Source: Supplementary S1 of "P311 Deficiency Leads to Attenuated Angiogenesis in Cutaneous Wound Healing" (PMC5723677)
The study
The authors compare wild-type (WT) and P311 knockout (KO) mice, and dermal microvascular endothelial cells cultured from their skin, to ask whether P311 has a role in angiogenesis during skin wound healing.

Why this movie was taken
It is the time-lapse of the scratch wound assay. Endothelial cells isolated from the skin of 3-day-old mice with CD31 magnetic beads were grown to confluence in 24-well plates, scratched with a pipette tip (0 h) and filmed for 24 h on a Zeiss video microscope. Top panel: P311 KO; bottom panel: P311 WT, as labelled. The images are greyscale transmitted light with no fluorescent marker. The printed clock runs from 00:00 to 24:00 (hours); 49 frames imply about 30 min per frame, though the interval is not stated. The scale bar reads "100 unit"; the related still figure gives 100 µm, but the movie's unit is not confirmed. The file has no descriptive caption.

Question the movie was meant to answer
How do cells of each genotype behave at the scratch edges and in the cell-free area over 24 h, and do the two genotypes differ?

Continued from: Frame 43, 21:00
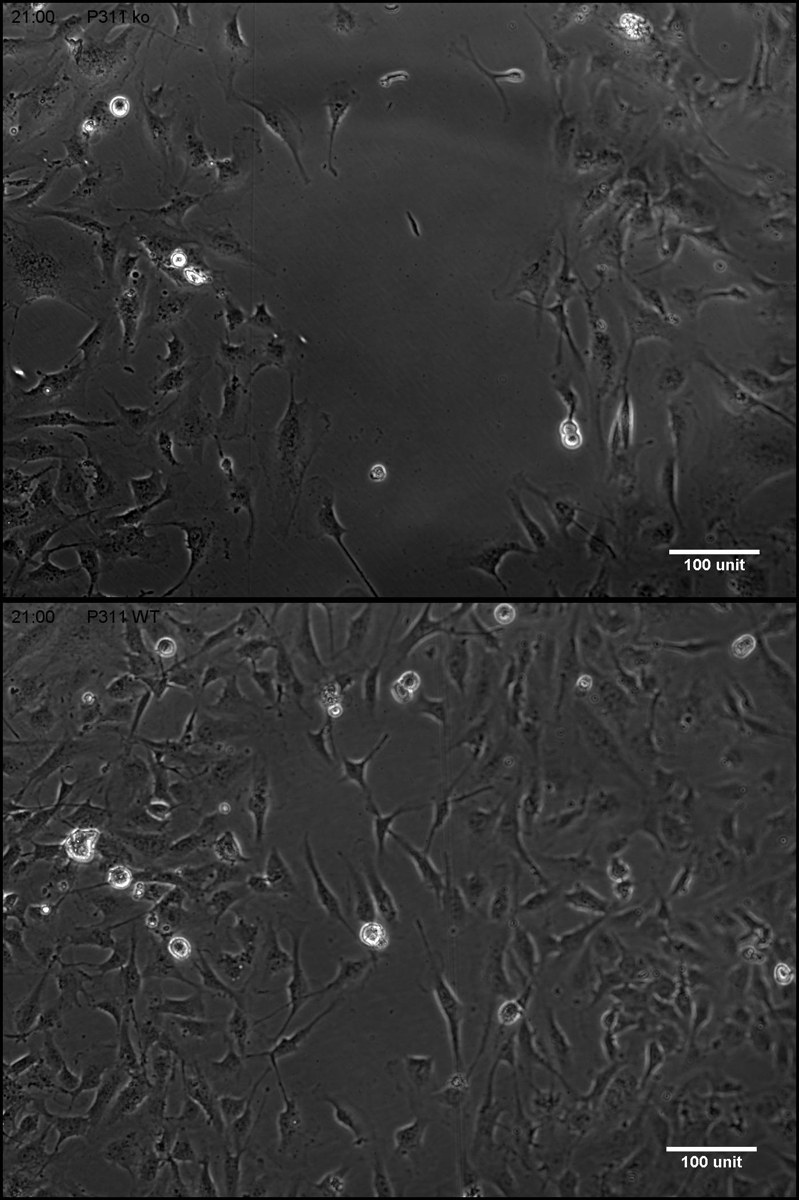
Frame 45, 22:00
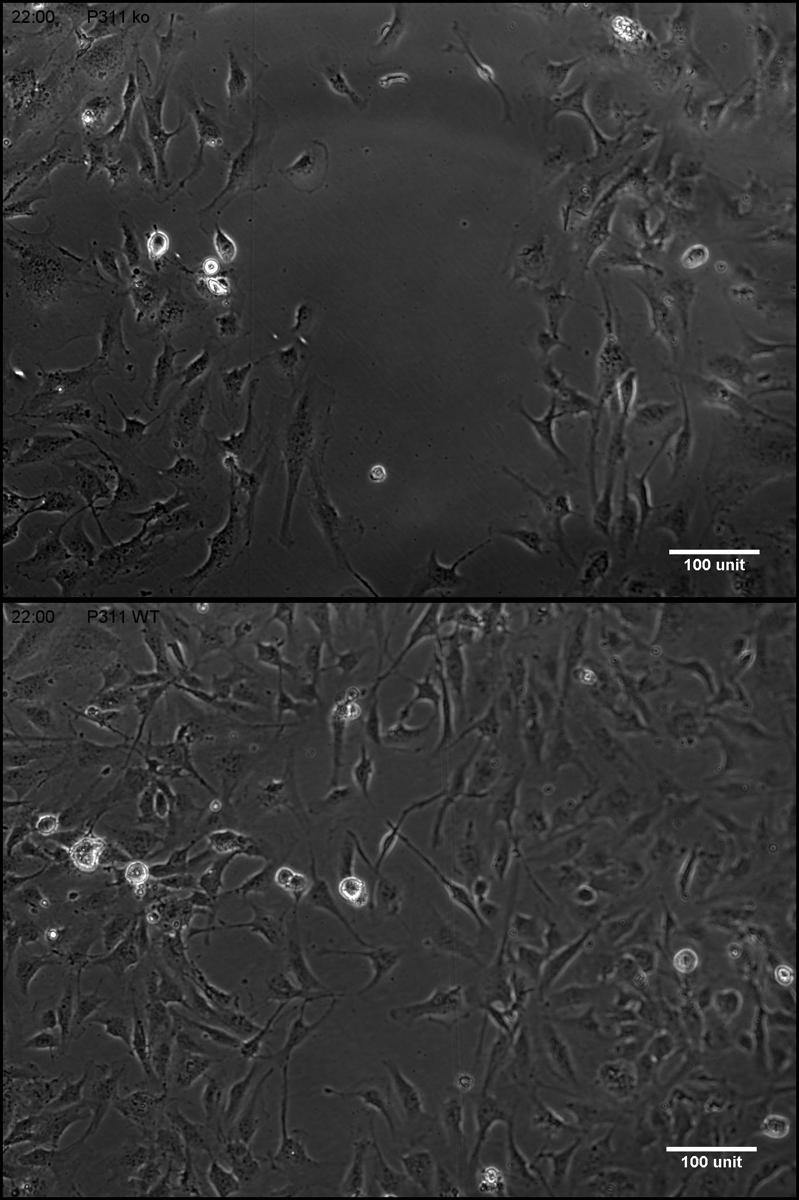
WT cells keep the upper wound bridged by exchanging contacts, so the link is dynamic rather than a fixed junction. The uppermost branched cell compacts and lets go of the chain, while the remaining crossing cells stay close to the right side. Beside the left margin a cell rounds by 21:30 and is a doublet by 22:00, placing probable daughters in the narrowing space. The bright body travels about 55 units with the end of one spindle as its companion separates, so that spindle is the likely carrier. Lower down, the 180-unit spindle shortens into a broad cell within 30 min, probably releasing an end adhesion.

KO cells gain mainly low in the gap: a right-side cell crawls about 60 units inward, nearing the opposite cell's tail. Higher up, a left-side invader broadens and advances slightly, but the right margin pulls back, leaving over 200 units mid-wound. The KO right-edge doublet respreads within 30 min and two left-margin cells round up, so proliferation probably continues despite uneven invasion.

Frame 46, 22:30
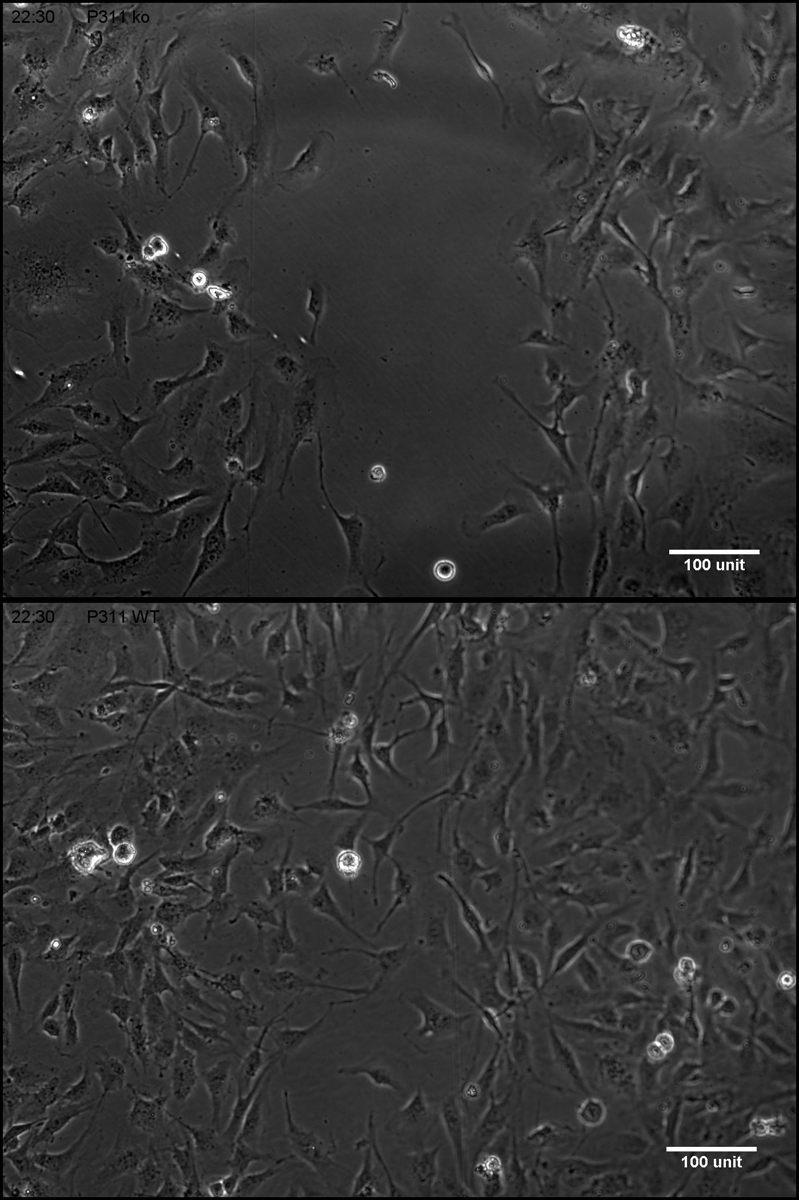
WT cells are rebuilding the bridge as quickly as they lose parts of it, again suggesting dynamic contacts. The long crossing spindle withdraws toward the right, while a compact cell just above stretches within 30 min into a spindle of about 80 units lying across the wound, apparently touching cells at both ends. Protrusion at opposite poles probably spans the space. The bright body travels a further 30 units or so in the same direction along the wound with its likely carrier.

In KO, the low right-side invader rounds up completely, probably for mitosis, though detachment is possible. Its gain is on hold. Opposite it, the low left cell moves its body back inward and now trails a thin process behind, reversing the retreat I described at 21:00. The mid-wound gap remains over 200 units.

The WT left-margin doublet flattens within 30 min and a right-sheet round cell becomes a doublet. One rounded KO left-margin cell also forms a doublet as its neighbour respreads, so division probably continues in both genotypes.

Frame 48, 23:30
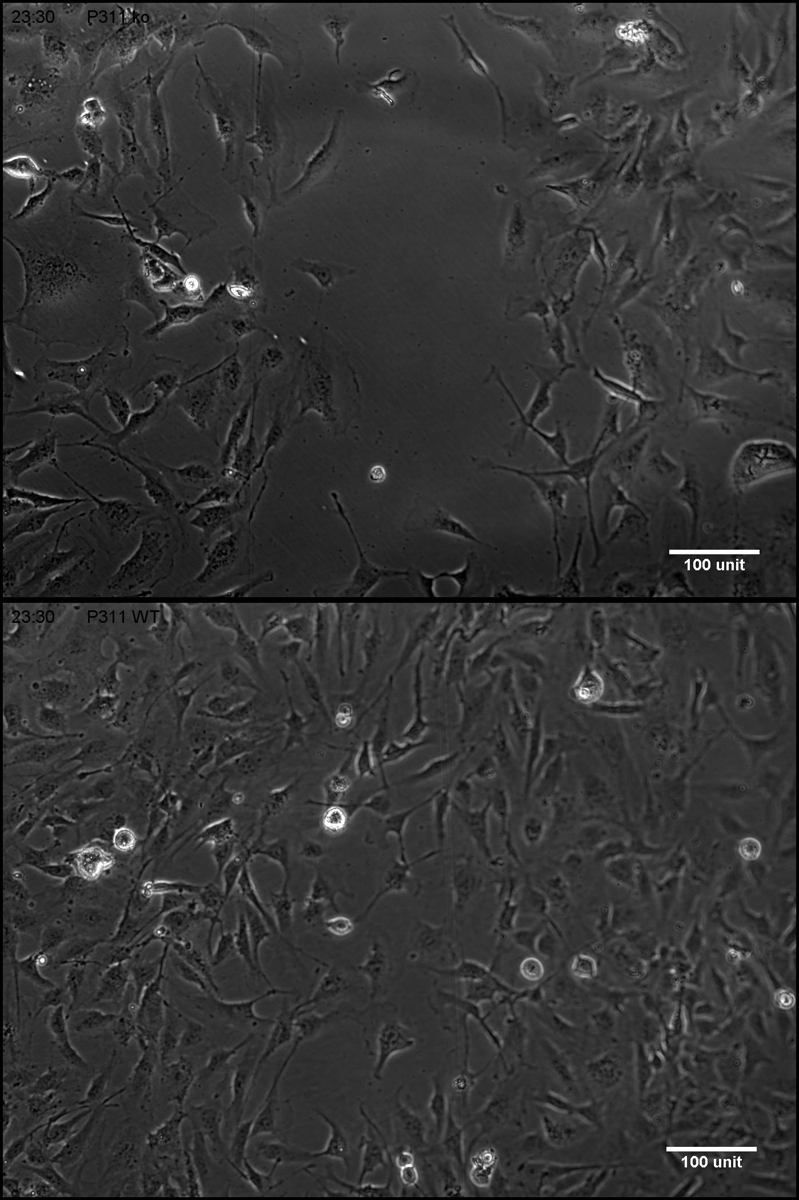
KO cells now nearly bridge the lowest part of the wound, and division as well as migration gets them there. The rounded right-side invader becomes a doublet by 23:00 and two flattening daughters by 23:30, so it was in mitosis, not detaching. Opposite it, the low left cell frees its long tail from the margin and crawls on until its front lies beside the daughters, while a neighbouring right-side cell also moves inward by about 50 units. Higher up, the left invader becomes multipolar rather than advancing strongly, and roughly 150 to 200 units remain open.

WT cells keep a branched chain across the upper wound, and the bright body moves another 45 units in the same direction to lie beside it. Below, a cell contracts to a bright lens, perhaps entering mitosis, and a rounded cell low in the gap becomes a doublet. Open patches persist there, so WT closure is advanced but still incomplete.

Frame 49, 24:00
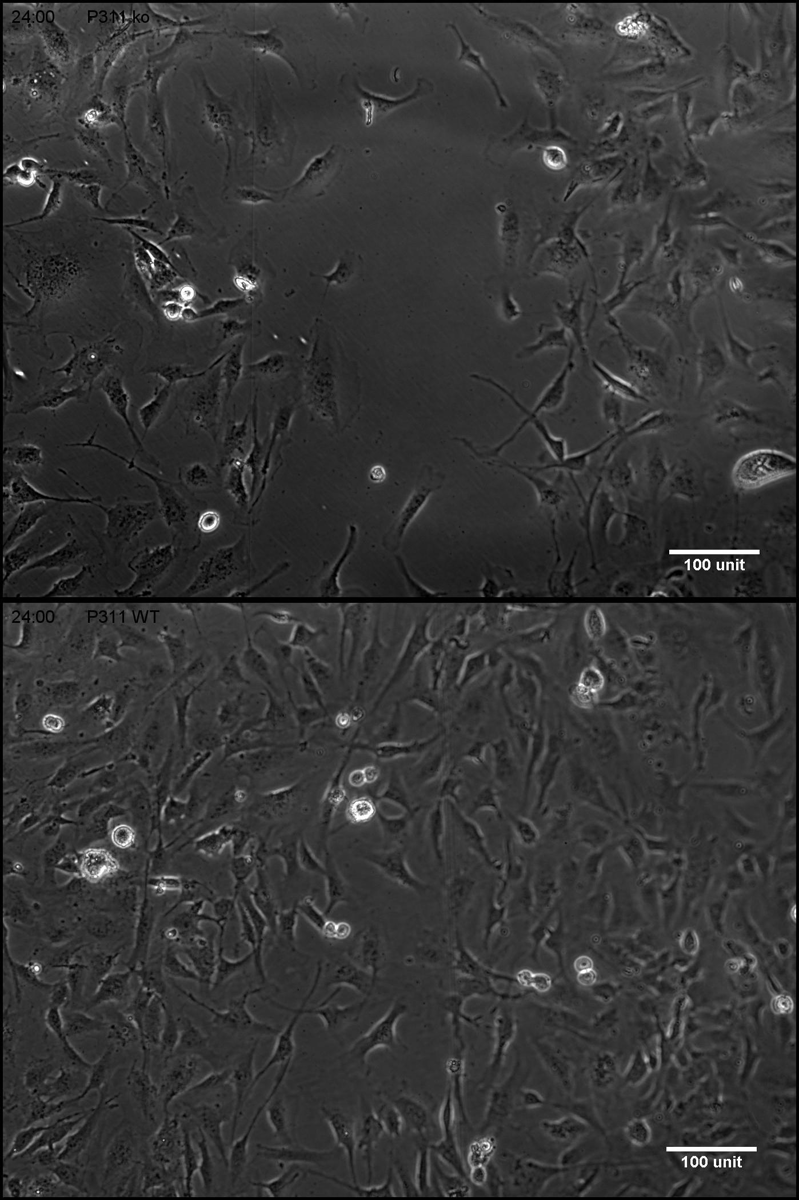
Division is still adding cells to the WT wound as the film ends. The cell that contracted to a lens has become a doublet, so it was entering mitosis; two round right-sheet cells also become doublets within 30 min, another pair appears beside the bright body, and the low-gap doublet is no longer rounded, probably because its daughters have respread. WT cells span most of the wound, leaving open patches low down.

KO cells still rearrange without closing. A low right-side cell moves about 40 units inward but aligns partly along the wound, while the opposite cell shortens, so their near-bridge loosens. A mid-wound invader gains about 25 units. At the top, a migrating cell stretches into a long spindle and drags along a bright body that had lain inert there since 02:00. Two margin cells round up, probably for mitosis. Roughly 150 to 200 units remain open mid-wound.

Over 24 h, KO cells protruded, migrated and divided, yet closed less. This fits P311 supporting sustained inward migration, but WT's denser start and seeded gap cells prevent this one pair of wells from proving it.

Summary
Scratching removed neighbouring endothelial cells and exposed substrate. The remaining cells filled it by migration, division and, mainly in WT, re-adhesion of loose cells. At 00:00 both gaps were about 670 scale units wide, with a denser WT margin. WT loose cells were spreading in the gap by 00:30. Cells of both genotypes moved inward by 05:00, mostly individually, probably by actin-driven protrusion and myosin-driven retraction. By then WT fronts averaged about 440 units apart, against 540 in KO, partly because WT absorbed seeded cells. From 05:00 to 09:30 both wells closed at a similar rate, nearly 30 units per hour. Margin cells rounded, divided and respread, often within 30 to 60 min.

After 09:30 WT again gained ground faster, roughly twice the KO rate until 15:00. By then its closest fronts were about 100 units apart, against nearly 300 in KO. WT cells linked the margins from 19:00 to 21:00 through contacts they repeatedly broke and remade. KO cells kept protruding and dividing, but often turned along the wound or retreated. They narrowed their gap more quickly after 19:00. At 24:00 WT cells spanned most of the wound, while KO cells left an average of 150 to 230 units open, about a quarter to a third of the start.

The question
The movie answers this partly. It clearly shows how edge cells behave: both genotypes protrude, migrate individually and divide, so P311 is not essential for these steps. It also shows slower closure in this KO well. The gaps start equal and differ by about 100 units at 05:00. The difference holds steady to 09:30, then widens; at 20:00 and 24:00 WT cells cross the wound but a KO space persists.

It cannot establish that P311 loss causes the difference. There is one well per genotype, WT starts denser (00:00), and loose WT cells seed its gap (00:30), just when the first lead appears. Division also contributes, so closure is not a pure measure of migration.

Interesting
1. KO cells seem to lose direction more than motility: leaders turn parallel to the wound or reverse, and their front slows mainly after 09:30. P311 binds filamin A and myosin heavy chain 9 and stimulates the Rac1 pathway in other cells (PMC6194156), so it might support persistence, but sparse neighbours could do the same. Confidence is low to moderate. Test by tracking speed and persistence at matched density, with P311 re-expressed in KO cells.

2. Cells of both genotypes advance as separate spindles with transient contacts. Junctions could be weak, TGF-β could have made the cells more mesenchymal, or other stromal cells could be present. The behaviour is clear; its cause is unknown. Test with CD31, VE-cadherin and α-SMA staining, and TGF-β receptor inhibition.

3. Division places daughters at the front and inside the gap, including the late KO near-bridge (23:00 to 23:30). WT shows more doublets, but has more cells. I am confident division contributes, but not that its rate differs. Test with mitomycin C, per-cell mitotic counts and a barrier-insert gap, which avoids scratch-loosened cells.

